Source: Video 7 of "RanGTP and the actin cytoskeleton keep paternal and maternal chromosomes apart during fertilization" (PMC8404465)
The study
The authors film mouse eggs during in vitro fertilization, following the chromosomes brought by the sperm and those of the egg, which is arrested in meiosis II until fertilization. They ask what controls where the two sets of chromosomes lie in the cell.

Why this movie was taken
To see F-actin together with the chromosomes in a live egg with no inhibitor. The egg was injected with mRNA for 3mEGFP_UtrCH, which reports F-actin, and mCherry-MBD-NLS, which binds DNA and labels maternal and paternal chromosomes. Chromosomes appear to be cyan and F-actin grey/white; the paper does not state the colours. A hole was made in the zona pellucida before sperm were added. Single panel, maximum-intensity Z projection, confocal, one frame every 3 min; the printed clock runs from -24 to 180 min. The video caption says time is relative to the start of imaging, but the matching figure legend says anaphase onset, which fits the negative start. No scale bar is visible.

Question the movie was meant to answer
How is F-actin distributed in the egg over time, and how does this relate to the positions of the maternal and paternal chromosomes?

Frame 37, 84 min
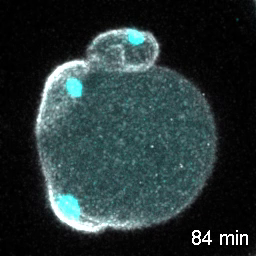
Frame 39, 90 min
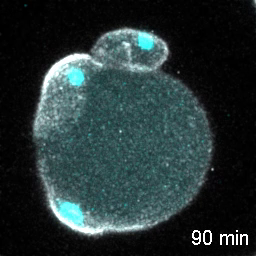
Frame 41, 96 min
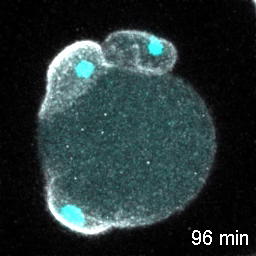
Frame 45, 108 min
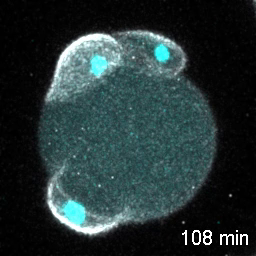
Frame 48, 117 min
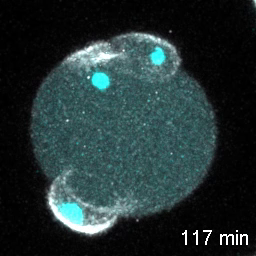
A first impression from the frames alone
A late maternal bulge resembles an aborted extra polar body and then reverses. Frames: the cortex swells around the retained set from 81-84 min, forms a deep cleft with the polar body and pinches on its far flank at 96-102 min. The set moves outward with the bulge. The base never closes, and the bulge flattens by 114-117 min. Inference: after meiosis II the egg builds a protrusion around the maternal genome similar to the one around the sperm DNA, so the female set may also risk extrusion. Two other eggs of the study kept this set clear of the membrane, so this may be an individual variant.

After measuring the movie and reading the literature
Retained egg chromosomes briefly form their own cone
In one filmed mouse egg, about an hour and a half after the egg's chromosomes divided, an actin-rich bulge like the one around the sperm's chromosomes grew around the set that stays in the egg, carried it outward and then flattened as it dropped back inside.

A mouse egg keeps one maternal chromosome set after meiosis II. In the one egg filmed with an F-actin reporter, that set does not simply wait for its pronucleus. Its first actin cap fades, actin returns, the surface swells around it, the set rides outward, then the swelling flattens and it drops back inside.

The cause is untested. There are no z-slices, no microtubule or RanGTP signal, and no second F-actin egg.

What is seen is plain. F-actin around the set, relative to the cell body, is 1.17 at 15 min, 0.78 at 48, 2.65 at 96 and 1.03 at 123. The set moves from 0.54 egg radii at 33 min to 1.10 at 93 and back to 0.73 at 120. The bulge has its own DNA and a cleft from the polar body. Its height is somewhat overstated, because the outline stays at 1.1-1.27 radii afterwards.

The first reader saw an aborted extra polar body that endangers the female set. The likeness to the sperm cone holds: similar F-actin and height in the same egg, and both flatten before the pronuclei swell. The danger is not shown. The base stays broad, no closing band is seen, abscission needs a spindle midzone, and no egg of seven lost its set.

The nearest known result is Scheffler et al., where nocodazole kept female pronuclei near the surface and a structure closely resembling the fertilization cone formed, then flattened, with actin patches. What is left as new is one case without drug, following loss of an earlier cap. It is not the anaphase protrusion that collapses by 35-45 min, since F-actin had fallen in between.

Nearness to the cortex is the obvious trigger, but the measurements do not favour it clearly. The set was no nearer when actin began to rise (gap 33-37 px) than at 45-51 min, with no cap (31-32 px). Actin at the sperm cone also dips at 45-48 min and recovers, so a timed change of the whole cortex is nearly as likely.

The bulge appears in 1 of 7 eggs whose retained set can be followed: three other fertilized and three sperm-injected eggs lack it, three of them measured and three judged by eye. It may be a variant, or enlarged by the reporter.

Fig 7A prints the rise in this same egg; the passages read describe neither the second cap nor its reversal. Scoring late maternal cones against distance from the cortex in the authors' 31 F-actin eggs would settle frequency and trigger.

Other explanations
1. Attempted extra polar body with risk of losing the maternal set (first reader). For: concavity beside the polar body; the sperm cone has been called an abortive polar body. Against: base stays broad, no constricting band seen, DNA compact and already segregated, abscission needs spindle midzone signals. Loss of the set occurred in 0 of 7 eggs. About 8%.

2. The anaphase-II protrusion over the internalized cluster persisting late (collapses at 35-45 min). Against: F-actin there falls to 0.78 and the outline to about 1.0 R before the late bulge. About 5%.

3. Projection overlap, fold or rotation. Against: bulge lies outside the egg outline, cleft from the polar body in frames 37-41, own DNA, three DNA sets tracked apart. For: inner edge overlaps the polar body after frame 43, and motion in z could distort position and gap. About 4%.

4. Blebbing or squeezing (zona hole, UtrCH overexpression, light). Against: bulges occur only over DNA, reverse cleanly, two pronuclei form. For: seen only in the one UtrCH egg, so exaggeration by UtrCH is not excluded. About 3% as sole cause.

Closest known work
PMC7864974 (opened), Scheffler et al. 2021, nearest: with nocodazole, female pronuclei near the surface had Rab11a and Spire2 behind them in a structure closely resembling the fertilization cone; it flattened, the pronucleus moved in fast, actin patches appeared. Controls formed the female pronucleus deeper, held by the spindle remnant. Same: female cone, flattening, inward move, actin remnant. Left as new: it occurs without drug in one egg, after an earlier cap was lost, and the outward phase is followed.

PMC8448345 (opened), Dehapiot et al. 2021: two anaphase-II protrusions; the one over the internalized cluster collapses at 35-45 min. Earlier and tied to spindle rotation; no second protrusion in the passages read.

PMC2746308 (opened), Deng and Li 2009: fertilization cone as abortive polar body; same idea, sperm DNA.

PMC3179692 (opened), Wang et al. 2011: cap protrusion needs myosin II and not spindle microtubules; abscission needs the midzone.

PMC8404465 (opened): source, pictures the bulge without comment in the passages read.

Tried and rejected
A whole-outline circle fit jumped between frames (R 84-102), so it was replaced by a fit to the undeformed right side. Rejected: persistence of the first anaphase protrusion (F-actin 0.78 in between); pure overlap (cleft and own DNA); late bulging in most eggs (absent in 6 of 7). Withdrawn on rechecking a check: drift towards the cortex as the established trigger. Searches for a spontaneous late maternal cone gave no direct match; only openly licensed papers are covered, and older classics were not readable.

